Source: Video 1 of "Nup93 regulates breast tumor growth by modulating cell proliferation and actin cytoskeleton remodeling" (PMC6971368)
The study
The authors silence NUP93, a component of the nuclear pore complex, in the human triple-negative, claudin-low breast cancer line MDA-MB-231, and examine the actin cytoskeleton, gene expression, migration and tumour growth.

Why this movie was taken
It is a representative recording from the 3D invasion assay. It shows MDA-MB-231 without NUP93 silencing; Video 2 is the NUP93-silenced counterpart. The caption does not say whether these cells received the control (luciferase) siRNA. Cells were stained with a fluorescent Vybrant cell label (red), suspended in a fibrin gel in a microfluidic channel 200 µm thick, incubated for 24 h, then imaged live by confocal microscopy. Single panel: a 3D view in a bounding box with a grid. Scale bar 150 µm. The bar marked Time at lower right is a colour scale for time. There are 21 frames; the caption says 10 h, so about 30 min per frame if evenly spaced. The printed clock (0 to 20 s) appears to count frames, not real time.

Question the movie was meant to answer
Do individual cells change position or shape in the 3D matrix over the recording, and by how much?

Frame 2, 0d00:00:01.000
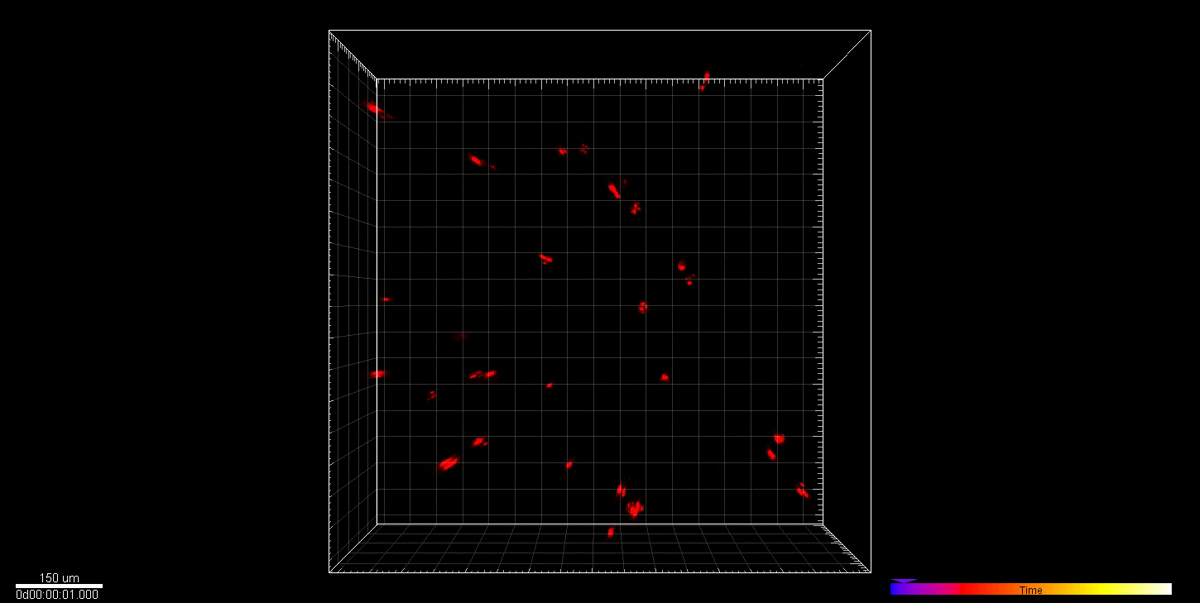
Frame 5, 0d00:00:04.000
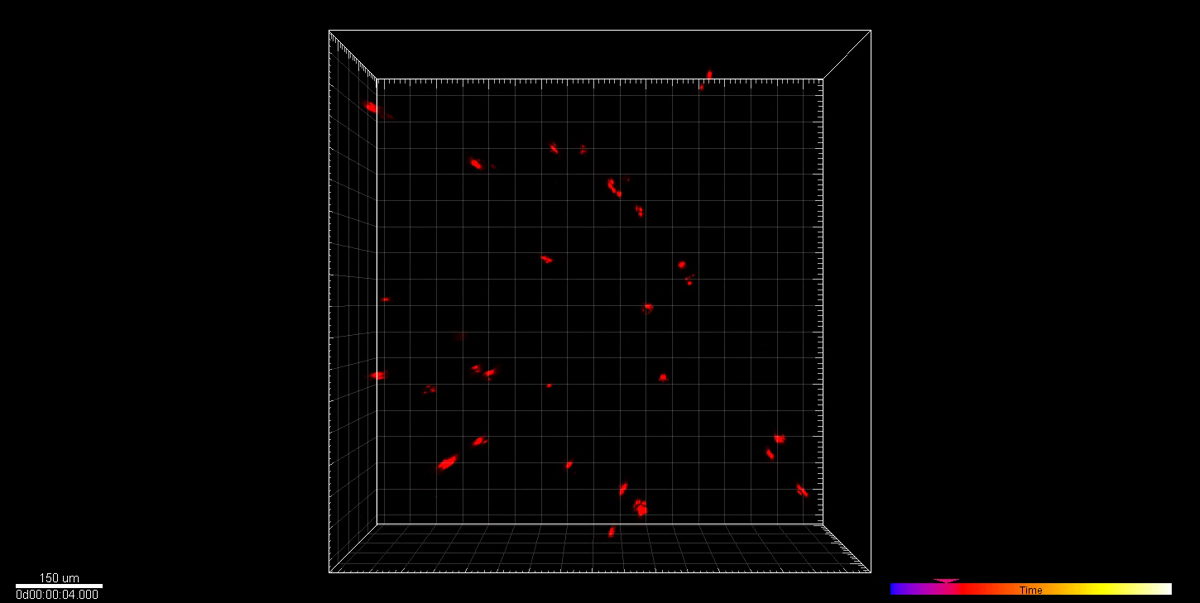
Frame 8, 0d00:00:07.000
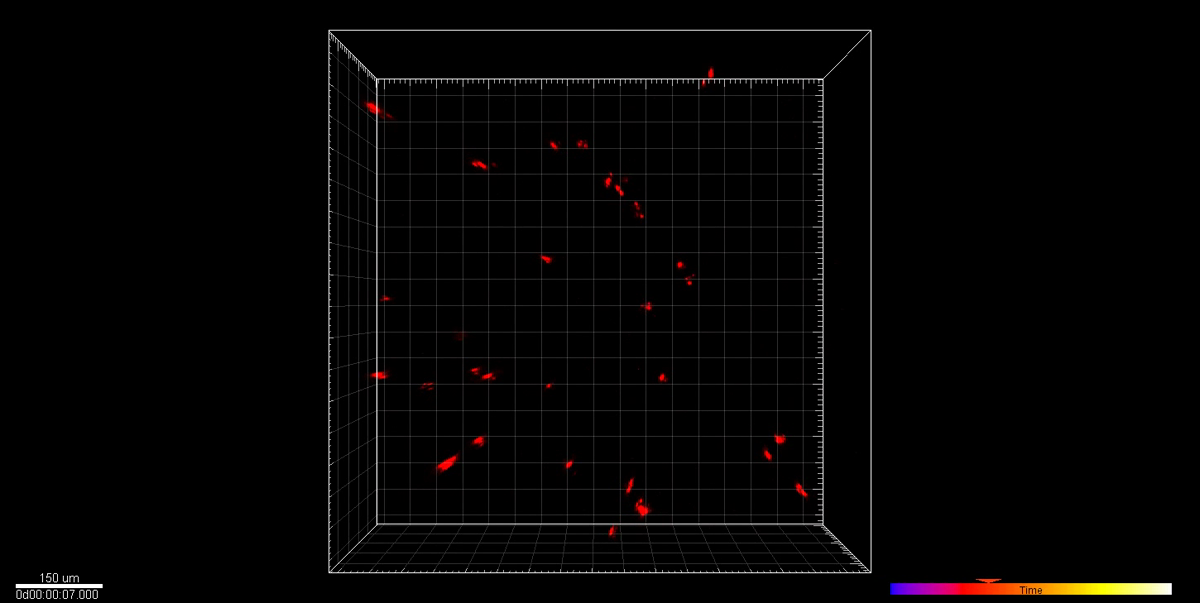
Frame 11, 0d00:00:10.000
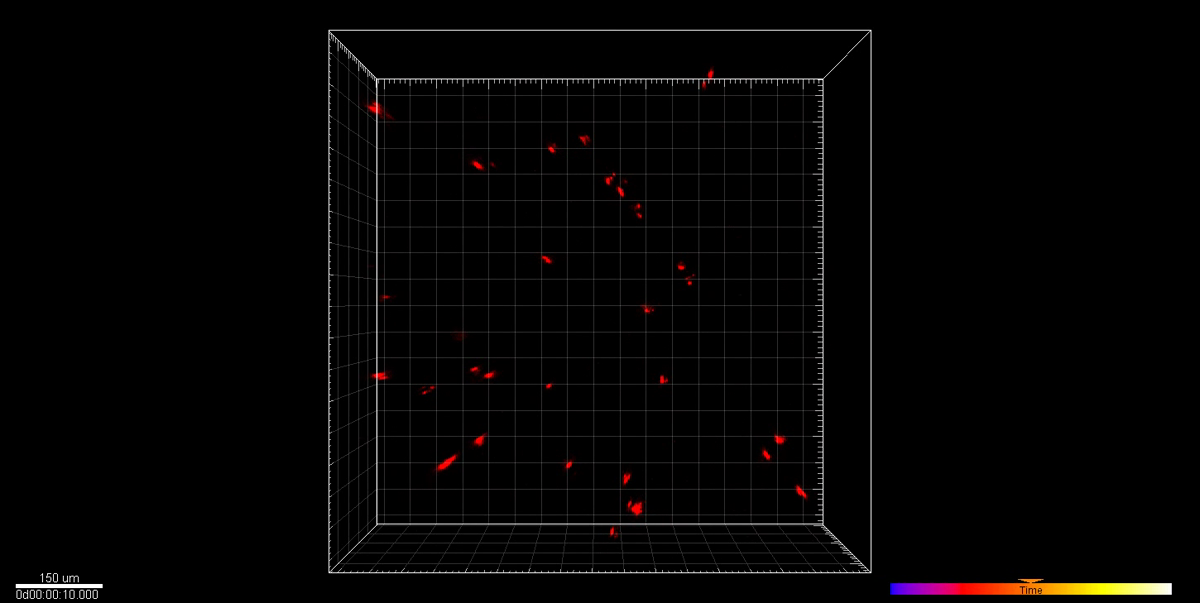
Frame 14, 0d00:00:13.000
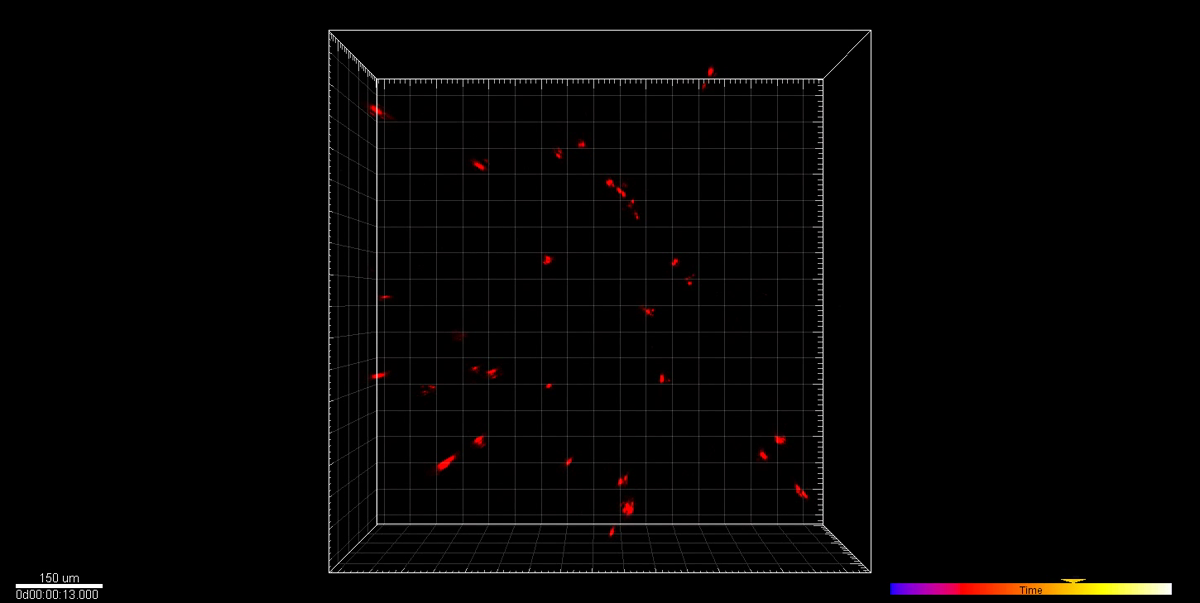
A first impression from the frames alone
A cluster and its neighbours sway one way and then back, as if coupled through local fibrin. Seen: the cluster moves right to about frames 6-9, then left by more than its first excursion, and stops by about frame 15. The spindle above also goes right (to about frame 8) and then left over a similar period, on top of its own upward move. The cell below may do the same, but only by a micrometre or a few, close to the reading error. Bodies further left barely move, so this is not whole-sample drift. My earlier notes treated these as independent crawls. Inference: the cluster may tension and then release or reverse its pull on shared fibrin, so part of a neighbour's 'migration' would be passive transport by the gel. Known: contractile cells deform fibrin over several cell diameters. Chance agreement of two movers is possible, since the timing match is loose.

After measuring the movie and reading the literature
Two neighbouring tumour cell groups turn back together
In one fibrin gel a clump of breast cancer cells moved about 20 micrometres right and then about 30 left while one neighbour made a smaller similar trip, but this is a single pair, distant unrelated pairs match about as well, and nothing shows that the gel carried the neighbour.

Two limits come first. The fibrin is not visible, so the proposed cause cannot be tested here; and the case rests on one pair in one movie, picked after looking.

The motion is real for two of the three bodies. A clump of MDA-MB-231 cells near the lower edge slides right by about 11 px (20 um) to frame 6, then left by about 18 px (32 um), mostly by frame 13. Both of its edges move, so this is not just a changing lobe. The small spindle above goes right by about 9 px to frame 7 and returns by frame 15, while climbing about 12 px. The cell below shifts under 3 px when an extra lobe appears at its side, and does not follow the cluster. The field as a whole is steady, and a cell about 110 um to the left stays put.

Do the two move together? Partly. Their turning points lie one frame apart and the main return begins in the same frame step; after removing trends the correlation is 0.88. That is the strongest evidence for coupling. Against it, the outward trips do not match: the cluster gains 4.6 px in frames 3-5 while the spindle moves slightly back, and the spindle then jumps 7.1 px as the cluster stalls. A neighbour carried instantly by the gel should not do that unless tracking error reaches about 2 px; a slowly relaxing gel fits better but needs an extra parameter.

The likeness is also not rare. Six of the other 77 moving pairs match at least as well, five of them more than 260 um apart; after detrending it is three of 77. Persistent random walks do so in roughly 10-25% of runs. None of the seven other close pairs shows strong coupling, and five of 26 tracks go out and back, including a distant body whose neighbour ignores it. The silenced-cell movie has no comparable reversals or close movers, so it cannot decide.

The paper plots only normalised invasion and micrometastasis area. Elsewhere, force transmission through fibrin (PMC10400639), passive dragging by contracted collagen (PMC6478854) and turning of this cell line with changing matrix strain (PMC3316584) are shown with visible matrix or beads. The plainest account, at about 65%, is two neighbours crawling and turning independently. Passive carriage (about 10%) and a delayed active response or shared track (about 15%) remain open, and only imaging the fibrin or beads would separate them.

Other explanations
(a) Passive carriage of the spindle by strained fibrin, about 10%. For: nearness, synchronous return, displacement smaller in the spindle; a viscous delay improves the fit. Against: non-proportional outward phase; the cluster's y stays flat through the spindle's 10-12 px climb. The simulated instant follower rejects the observed r = 0.68 if tracking noise is 0.8 px (0% as low) and weakly at 1.5 px (7%, gain 0.36), but not at 2 px (33%), so this simulation alone does not exclude it. The other close body, the cell below, shows no matching motion (r 0.03).
(b) Active delayed response, or a shared fibre track or gradient, about 15%. For: lagged r 0.87, near-synchronous turning. Against: 10-25% by chance; post hoc choice; peak lag is one frame but return lag is zero.
(c) Contact, exchange or lobe rearrangement between the bodies, about 7%. For: the cluster changes shape and carries lobes toward the spindle. Against: both cluster edges translate.
(d) Stage/z drift or perspective, <3%. Against: median shift near zero, neighbour at (568,464) still. Depth unknown, so true spacing may be larger than projected.

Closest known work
Nearest opened: PMC10400639 (passages read): fibroblasts and cancer cells in labelled 3D fibrin, cell-ECM-cell force transmission from correlated matrix fluctuations, with control for mere proximity. Same: fibrin, neighbouring cells. Differs: measures fibrin, not sway of cell bodies.
PMC3316584 (passages): MDA-MB-231 in collagen, fluctuating strain energy, local strain changes precede turns. Same: line, turning in 3D. Differs: collagen, beads, single cells.
PMC6478854 (passages): contractile fibroblasts passively drag macrophages/beads with collagen. Same: proposed passive transport. Differs: cells, matrix.
PMC6414652 (passages): stretch-recoil "slingshot" migration, MDA-MB-231 included. Differs: synthetic fibres, recoil of the cell itself.
PMC10797481: abstract opening only.
Left as new: only one unreplicated pair with near-synchronous reversal; no new mechanism.

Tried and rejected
Whole-field and radial drift: rejected after frame 2. Threshold dependence: none. Lobe change as the cause of motion: rejected for the cluster, likely for the lower cell. Corrected on re-check: I had thought the spindle turned back before the cluster; the steps show the cluster peaks first (f6 v f7) and the main return starts together, so that argument is withdrawn. I had also leaned on the 0.8 px follower simulation; with 2 px noise it no longer excludes a follower. An earlier count of 9 of 78 pairs at r >=0.68 included this pair; like for like it is 6 of 77 others. Many of those distant matches may be one-way drifts, so detrended counts (3 of 77) are the fairer test. Automatic and hand-seeded tracks give slightly different r (0.71 v 0.68). True 3D distances and fibrin strain: not recoverable.

